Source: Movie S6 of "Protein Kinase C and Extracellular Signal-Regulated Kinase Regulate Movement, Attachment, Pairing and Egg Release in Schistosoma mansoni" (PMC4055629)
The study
The authors ask what two groups of signalling enzymes, protein kinases C (PKC) and extracellular signal-regulated kinases (ERK), do in the human blood fluke Schistosoma mansoni. They treat living adult worms with drugs that alter these kinases and follow the worms in culture for up to 96 h.

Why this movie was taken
It shows the treatment with 1 µM PMA, a phorbol ester used as a PKC activator. Adult worms, recovered from mice as male-female pairs, were placed at 3-6 pairs per well of a 24-well plate in RPMI medium with serum at 37°C; medium and drug were replaced daily. Filmed in colour through a binocular dissecting microscope; no fluorescent marker. Single panel, made of successive clips at 1, 24, 48, 72 and 96 h; the time is printed at top left and the treatment at the top of the picture. No scale bar is mentioned; frame interval and playback speed are not stated. Untreated worms are in a separate movie.

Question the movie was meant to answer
How do adult worms look and behave in PMA at each time point, in their posture, movement, pairing and contact with the dish?

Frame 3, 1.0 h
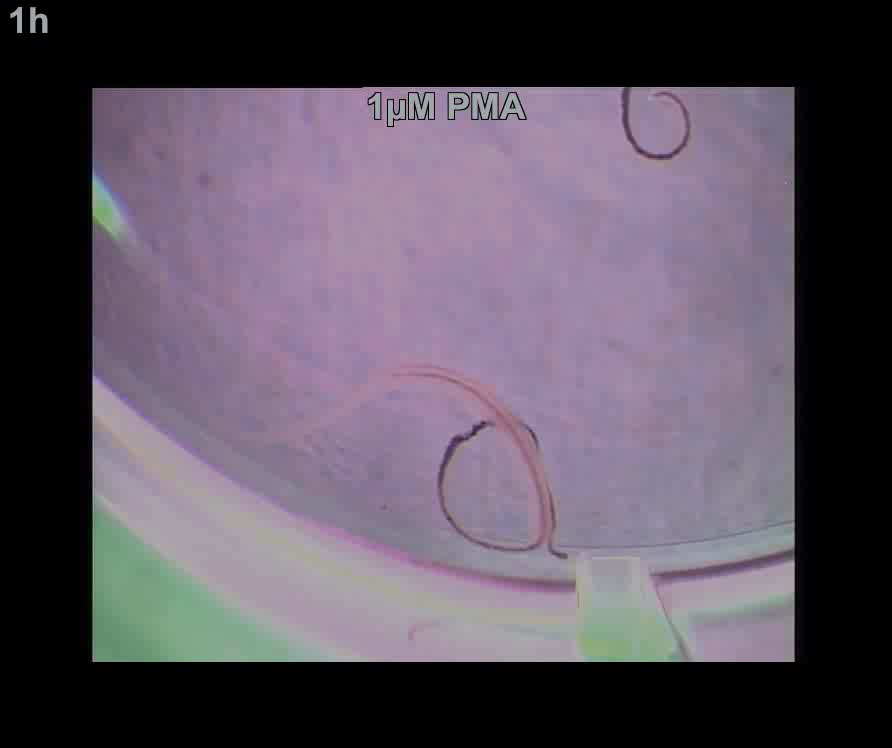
Adult *Schistosoma mansoni* live as couples: the broader, muscular male grips surfaces with his suckers and folds his flanks into a gynaecophoric canal that holds the thin female. Circular, longitudinal and dorsoventral muscles beneath a syncytial tegument, driven by a simple nervous system, produce crawling, attachment and the male's clasp. Protein kinases C are expected to tune these muscles, nerves and the tegument, partly through ERK. PMA mimics diacylglycerol, the lipid that normally switches on conventional and novel PKCs. In schistosomes it activates PKC and ERK at first but down-regulates PKC after overnight exposure (PMC5071895), so only this first clip should show worms with PKC driven hard; the later ones may show worms short of it.

After 1 h, the worms are extended and curved rather than shrunken or tightly contracted. Near the well wall, a broader, pale worm, probably a male, arches across a slender dark one, probably a female, whose darkness would come from haem pigment in her blood-filled gut. Much of the dark body loops free, so the two are in contact but at most partly clasped; crossing bodies could look the same. Another slender dark worm lies curled farther out, with no partner visible in view. In the untreated movie at 1 h a pair is clasped along its length with only the female's tail free, so this loop could be an early loosening, but one pair in each is too few to say.

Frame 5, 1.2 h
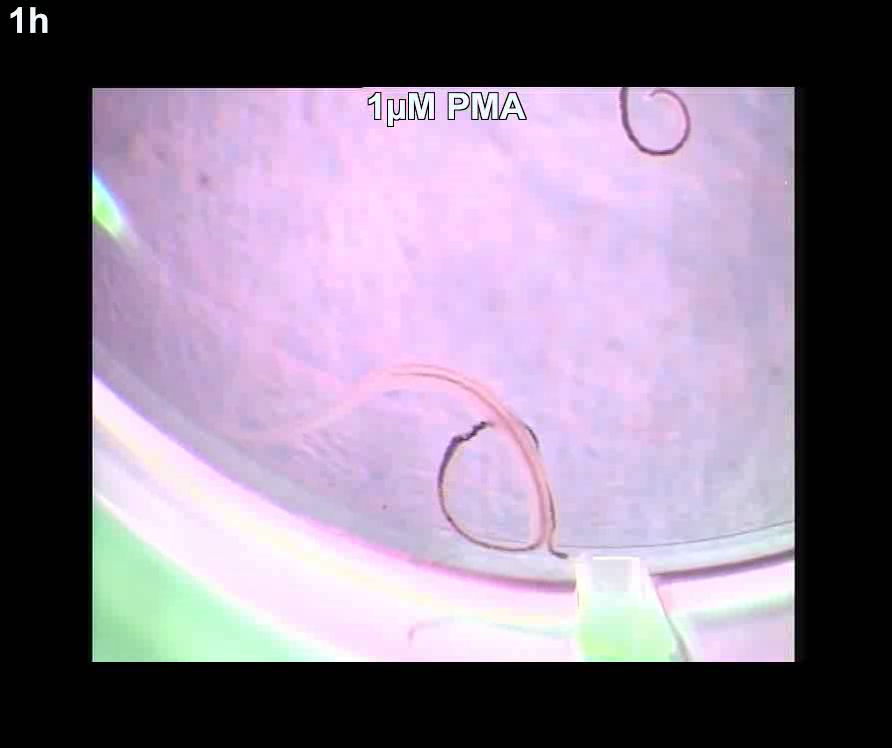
The worms hold their posture over this short stretch, and the printed clock still reads 1 h. The slender dark worm keeps the same free loop beside the pale one, and its contact with that worm and with the base of the well wall is unchanged. The lone curled worm has shifted slightly at most.

The pale worm, probably the male, now shows a long, thin, tapering end reaching toward the wall. This end was already faintly present and the picture has brightened, so it is not clear evidence of stretching, but the worm is longer than the earlier view suggested. Such a drawn-out body fits relaxed longitudinal muscle with some circular-muscle tone, and argues against general spastic shortening at this point. Holding still so briefly does not show paralysis: these worms pause between movements, and any PKC effect on nerve or muscle could still be developing.

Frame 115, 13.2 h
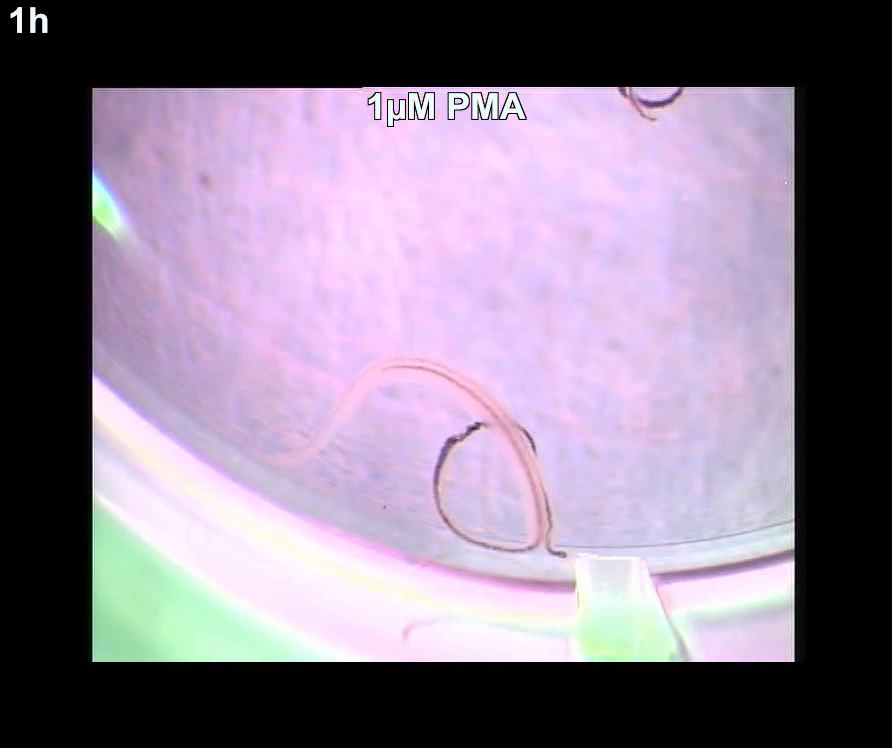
The worms are still moving, but mostly in parts of the body rather than by travelling, and the clock still reads 1 h, so this is one short stretch of behaviour. The pale worm, probably the male, draws in and bends his thin free end: the long taper becomes a shorter, thicker S-curve while the part at the wall stays put. Longitudinal muscle probably shortens this region, more on one side than the other, and displaces fluid and tissue that thicken it.

The curled dark worm first slides mostly out of view, then a slender end appears beside its coil, either its own tip or a partner's. The well wall does not shift, so this is not a moving dish, though medium flow could help carry the worm.

The probable female's loop barely changes. Nerve and muscle therefore still work after 1 h in PMA, without general paralysis or spastic shortening. The fixed end at the wall could be sucker grip or simply resting contact.

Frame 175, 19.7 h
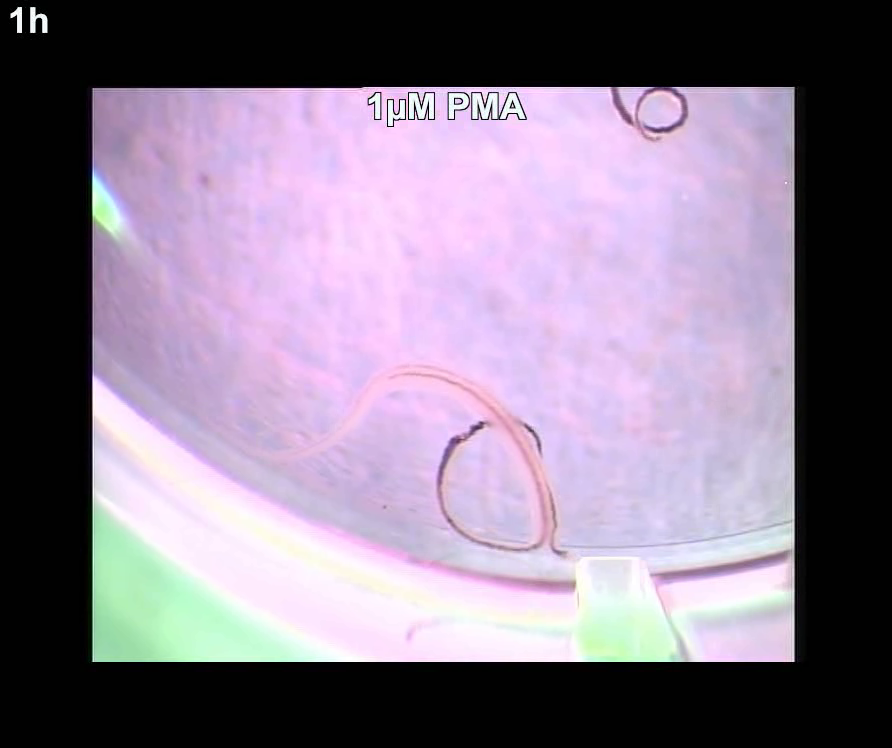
The curled dark worm, probably a female, stays tightly coiled and still has active control of one end. As more of her comes into view, the body appears to make a full turn and cross itself, so the slender end is most likely her own tip rather than a partner's. The ring moves inward almost without changing shape, so drift or movement of her unseen part is more likely than crawling by the coil. The tip then bends sharply toward the ring while the coil stays put, a local movement best explained by longitudinal muscle shortening on one side. This tip is paler than the rest, as expected for a female's front end, which has less of the pigmented gut.

The probable male slightly lowers his arch, and his free end thins out again toward the wall, so the earlier shortening was reversible rather than a fixed contracture. He and the probable female keep their contact and her loop persists. The clock still reads 1 h.

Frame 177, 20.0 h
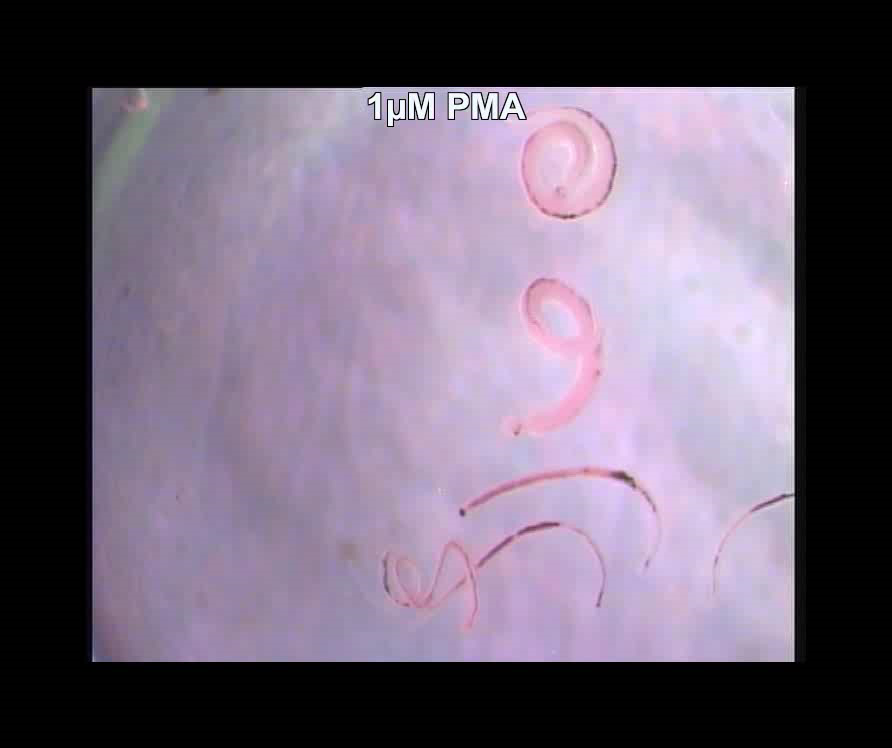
The worms are now at a later stage of exposure, very likely 24 h: this is a new clip from a different field with no clock printed yet, so nothing here shows how they changed or whether they are the same animals.

Males and females now lie mostly apart. Two thick, pale worms, almost certainly males, are strongly curled: one is wound into a flat spiral, the other makes a closed loop with one end free. At least three slender worms, probably females judging by their dark gut, lie free as arcs or a tangle. Dark beading along the spiralled male's rim could be his own gut or a held female, so he may not be unpaired. In the untreated movie at 24 h, the worms are long and loosely curved with females held in the canal, so both the winding and the separation differ from control.

Longitudinal muscle shortened along one side would produce such coils. The cause need not be an active kinase: PMA down-regulates schistosome PKC overnight (PMC5071895), and worms given a PKC inhibitor in a companion movie also coil and separate, so loss of PKC control over muscle or motor nerves is at least as likely as sustained activation.

Males curled like this probably lack a flat ventral hold on the dish, but one still cannot separate fixed contracture from a passing posture.

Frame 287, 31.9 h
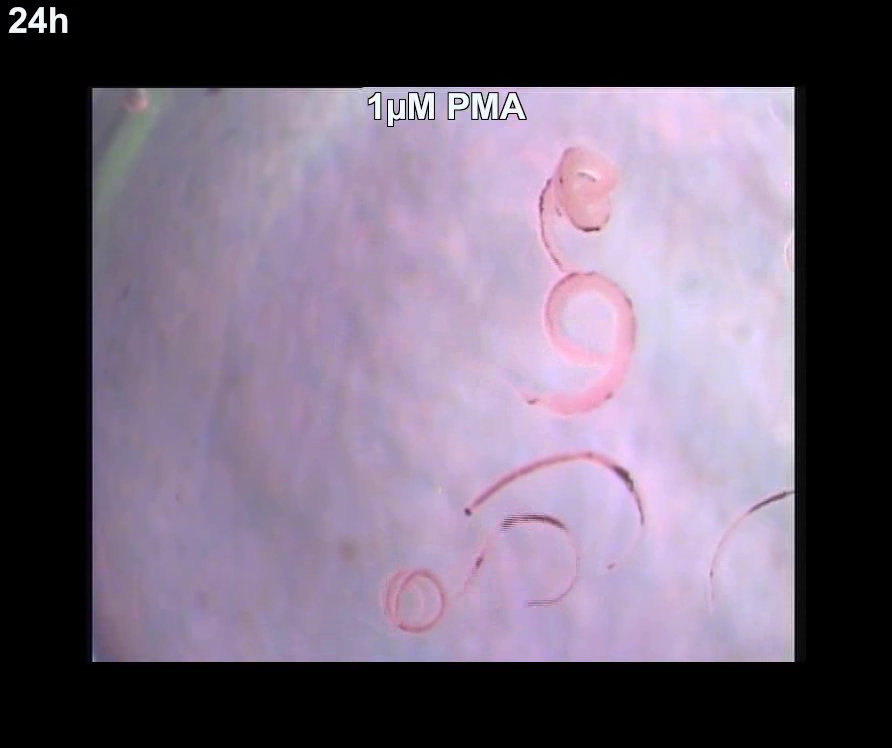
The worms are alive and contractile after 24 h in PMA, as the clock now confirms, but they bend and coil rather than crawl. The spiralled male first winds gradually tighter, then quickly folds into a compact knot, while a thin, dark-beaded strand swings out toward the other male. The strand could be his own tapering tail with gut pigment or a female emerging from his canal, so this is not clear evidence of unpairing. The second male's loop widens, narrows and widens again without opening, so his coil is adjustable, not a rigid contracture. A third pale, thick-bodied coil swings briefly into the field's edge and slides back out, very likely another curled male; whether it moves itself or is carried cannot be told.

The slender worms are active too: a wavy tangle becomes a neat ring, and the neighbouring arched worm hooks more sharply, its edges split by video interlacing, which indicates fast movement. Ring and arch may even be one female.

Longitudinal muscle shortening on one side probably drives these bends. Untreated worms at 24 h also bend, but stay long and paired, so the persistent winding goes with the treatment. By now PMA may have depleted PKC as well as activated it, so the movie cannot say which state biases the worms toward coiling, and sucker grip remains unresolved.

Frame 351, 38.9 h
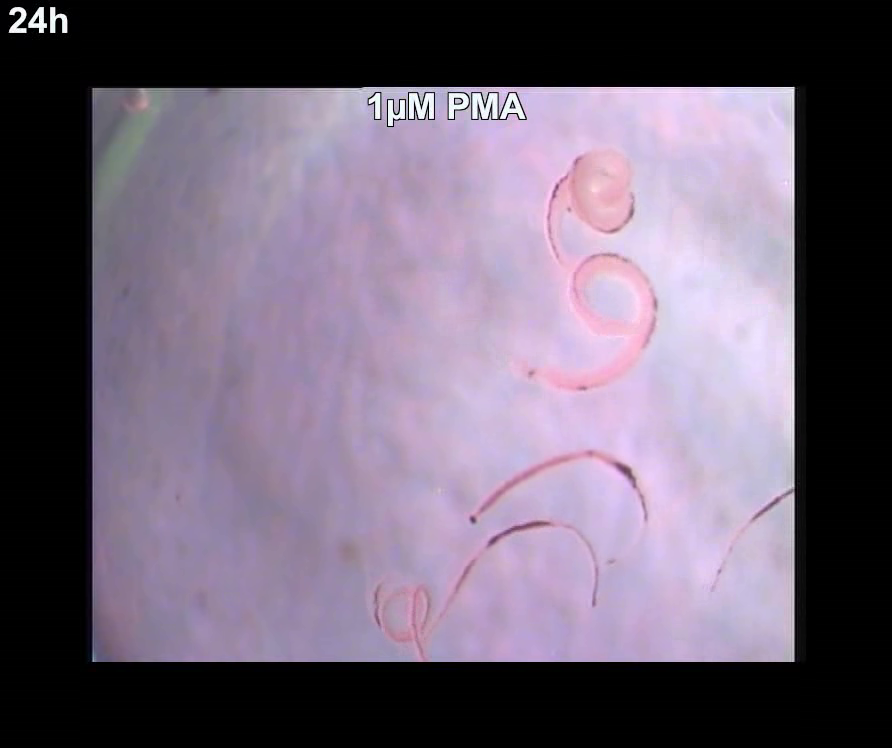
The males keep contracting after 24 h in PMA, but the work goes into reshaping coils rather than travel. The second male squeezes his loop from a broad ring to a narrow oval, then lets it open into a smaller, rounder one, never uncurling. Longitudinal muscle probably tightens and partly relaxes over a persistent one-sided tone, the kind of imbalance that disturbed PKC signalling, too much or too little, could leave. His free end shifts with him, so there is no clear sign of a sucker anchoring it. The knotted male rolls and closes the gap in his coil; the dark-beaded strand stays joined to him, so a female leaving his canal is not shown.

The ring and hooked arch now look continuous, supporting one female with a pale, coiled front region and a darker, gut-filled hind region. She loosens the ring into crossing loops while her hind part straightens, then re-arches. The neighbouring long female barely moves, while the one at the field's edge briefly straightens and bends back, so activity differs between worms.

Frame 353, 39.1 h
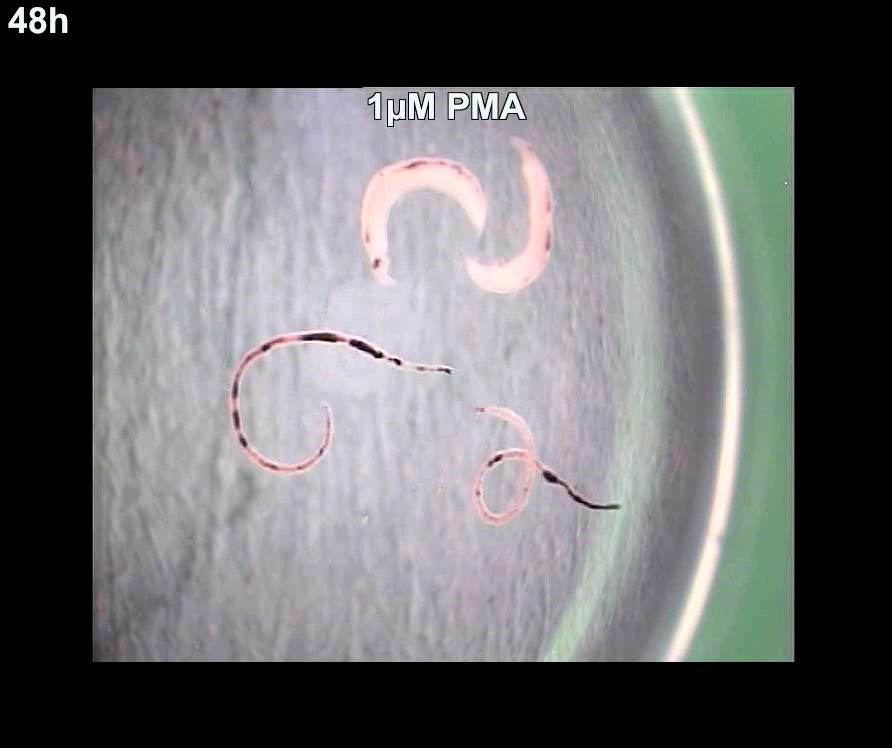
The clock now reads 48 h, and every worm in view lies alone: two thick, pale males and two slender females, all separated, with no female in a male's canal. This is a new clip of a different field, with other worms in the well possibly out of view, so unpairing is seen as a state, not an event. In the untreated movie at 48 h, both couples in view are still joined, the female's dark tail trailing from the male, so separation goes with PMA rather than with time in culture.

The males form open C-shapes, not the closed coils of 24 h, and look stubbier for their width. Sustained longitudinal muscle tone could shorten and bend them, but individual variation or a passing posture could too. They appear to lie on their sides, which would leave little ventral surface for grip.

Dark flecks along both males' outer edges, with no female attached, support gut pigment as the source of the earlier beading. The females' gut pigment is broken into clumps, and one female is looped. A single view cannot show movement.

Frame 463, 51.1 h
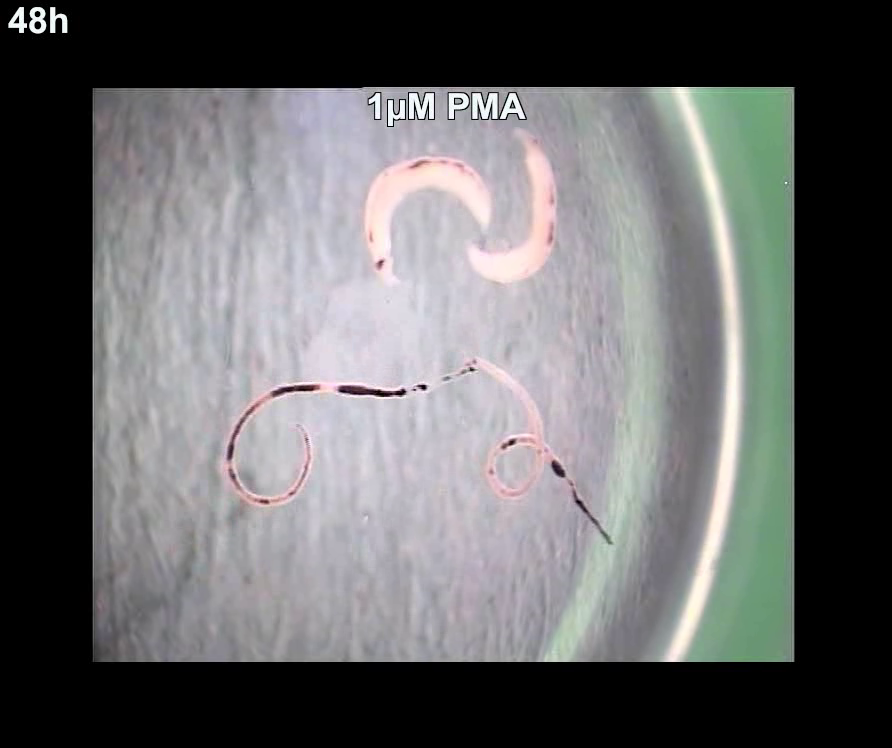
The females and males now behave very differently after 48 h in PMA. The long female throws her body through rapid, large bends: her hooked, paler end, probably the front, whips open, her body stretches into an S, and she then hooks up again. The looped female swings her pale end out toward the wall and back while her loop tightens. Their nerves and longitudinal muscles clearly still work, yet neither makes sustained progress and both ends sweep freely, with no visible sucker anchorage. The long female's gut pigment merges and separates as she bends, probably because body-wall or gut muscle squeezes the contents along. The two females' tips meet at the end, most likely by chance.

The males keep their C-shapes almost unchanged and only shift. One drifts slightly, then moves more sharply just as the long female's hind tip brushes his outer curve, so she probably pushes him. He neither grips the dish firmly enough to resist nor bends to clasp her, as a responsive male might. Held curvature without reshaping, unlike the males at 24 h, favours steady tonic contraction over flaccid paralysis, but a brief clip cannot exclude rest, and whether PKC is active or depleted by now is not shown.

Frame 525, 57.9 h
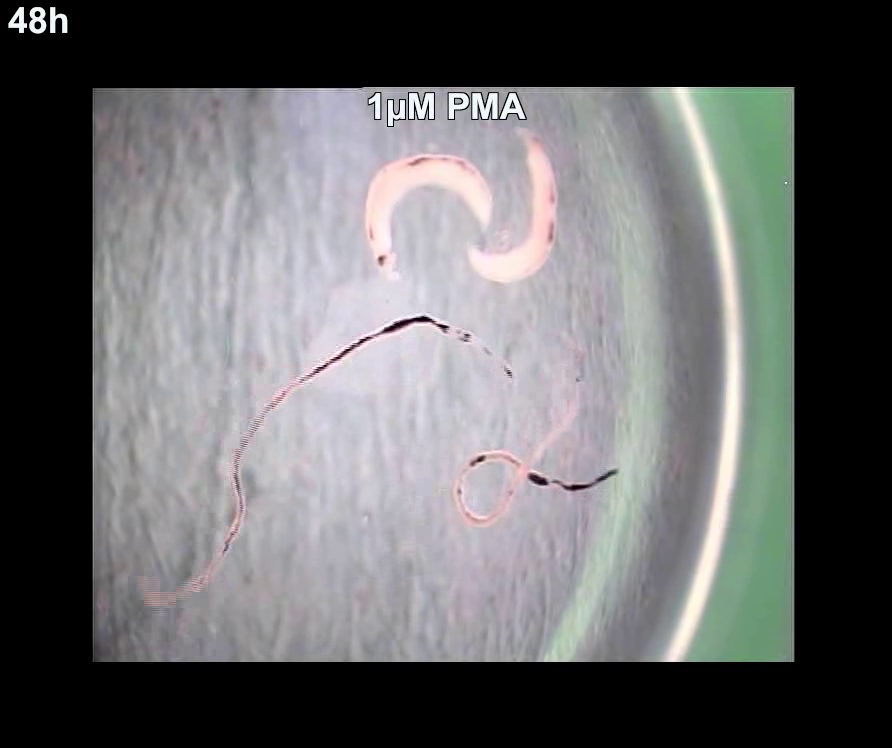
The long female now unrolls and lengthens, showing that 48 h in PMA has not locked her muscles short. Her paler end, probably the front, first folds from an open hook into a tight hairpin, then flings outward as the body becomes longer and thinner, with interlacing marking the fastest parts. Longitudinal muscle probably relaxes while circular muscle squeezes the body narrower, drawing the gut pigment in her front half into a fine line. Her hind end bends the opposite way and shifts too, so neither end acts as a firm anchor.

The looped female keeps her ring but swings both ends: her pale front moves away from the neighbour's tip and looks fainter, perhaps because it lifts out of focus, while her dark hind end flexes upward. Their separation supports chance contact.

The males hold their C-shapes, with at most slight changes at their tips, which strengthens the case for steady contraction in them. Untreated males at 48 h look quite different: long, supple and still holding females, with one couple fixed at the well wall while the rest of the body sweeps. The stiff, unattached males therefore go with PMA, though the movie does not report what PKC is doing in them.

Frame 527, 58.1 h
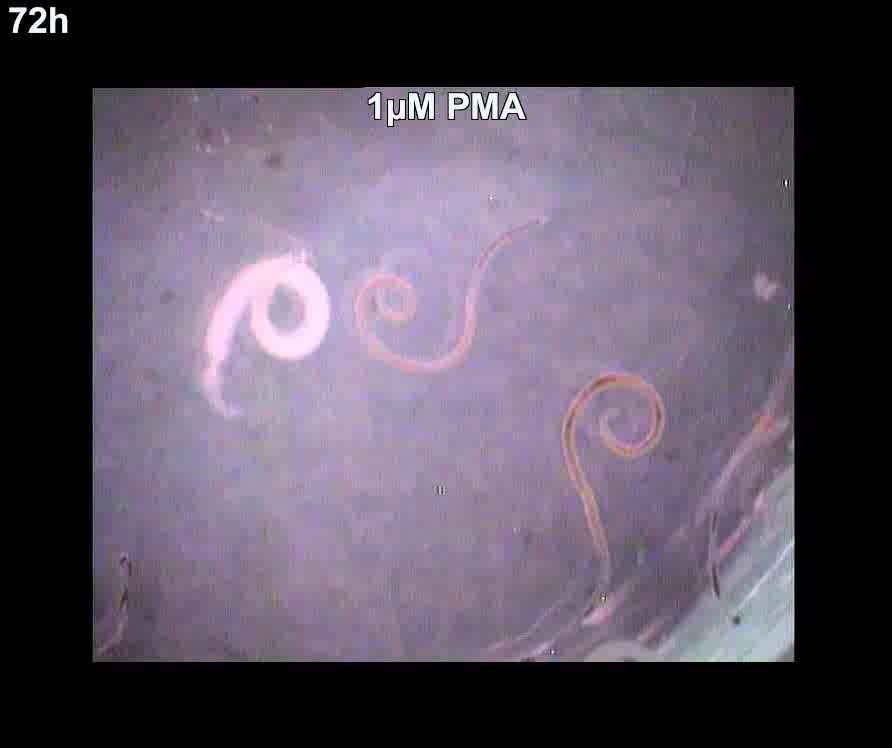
The worms in view remain uncoupled, and most are coiled, at 72 h by the printed clock, although this is a new clip and may show different animals. One thick, pale male lies in a closed loop with a thin end free, and no female is visible in his canal. That end narrows beyond a small bump, probably his front with the ventral sucker, and it lies clear of the wall. Two slender worms, probably females, lie apart, each winding one end into a smooth spiral while the rest stays extended. A third slender body with dark gut-like segments lies nearly straight at the well wall; it could be another female, or one seen by reflection. The untreated couples at 72 h are still joined and only loosely bent.

Longitudinal muscle shortened along one side would produce these curls, and coiling in both sexes fits disturbed control of muscle tone, though a single view cannot separate held tone from a passing bend. By this time PMA may have depleted PKC rather than kept it on.

The two spiralled females' gut pigment looks sparser than at 48 h, with only thin lines and a dark streak. They may have emptied blood pigment without red cells to eat, but the dimmer, tinted lighting prevents a firm comparison, and the slender body at the wall still carries dark clumps.

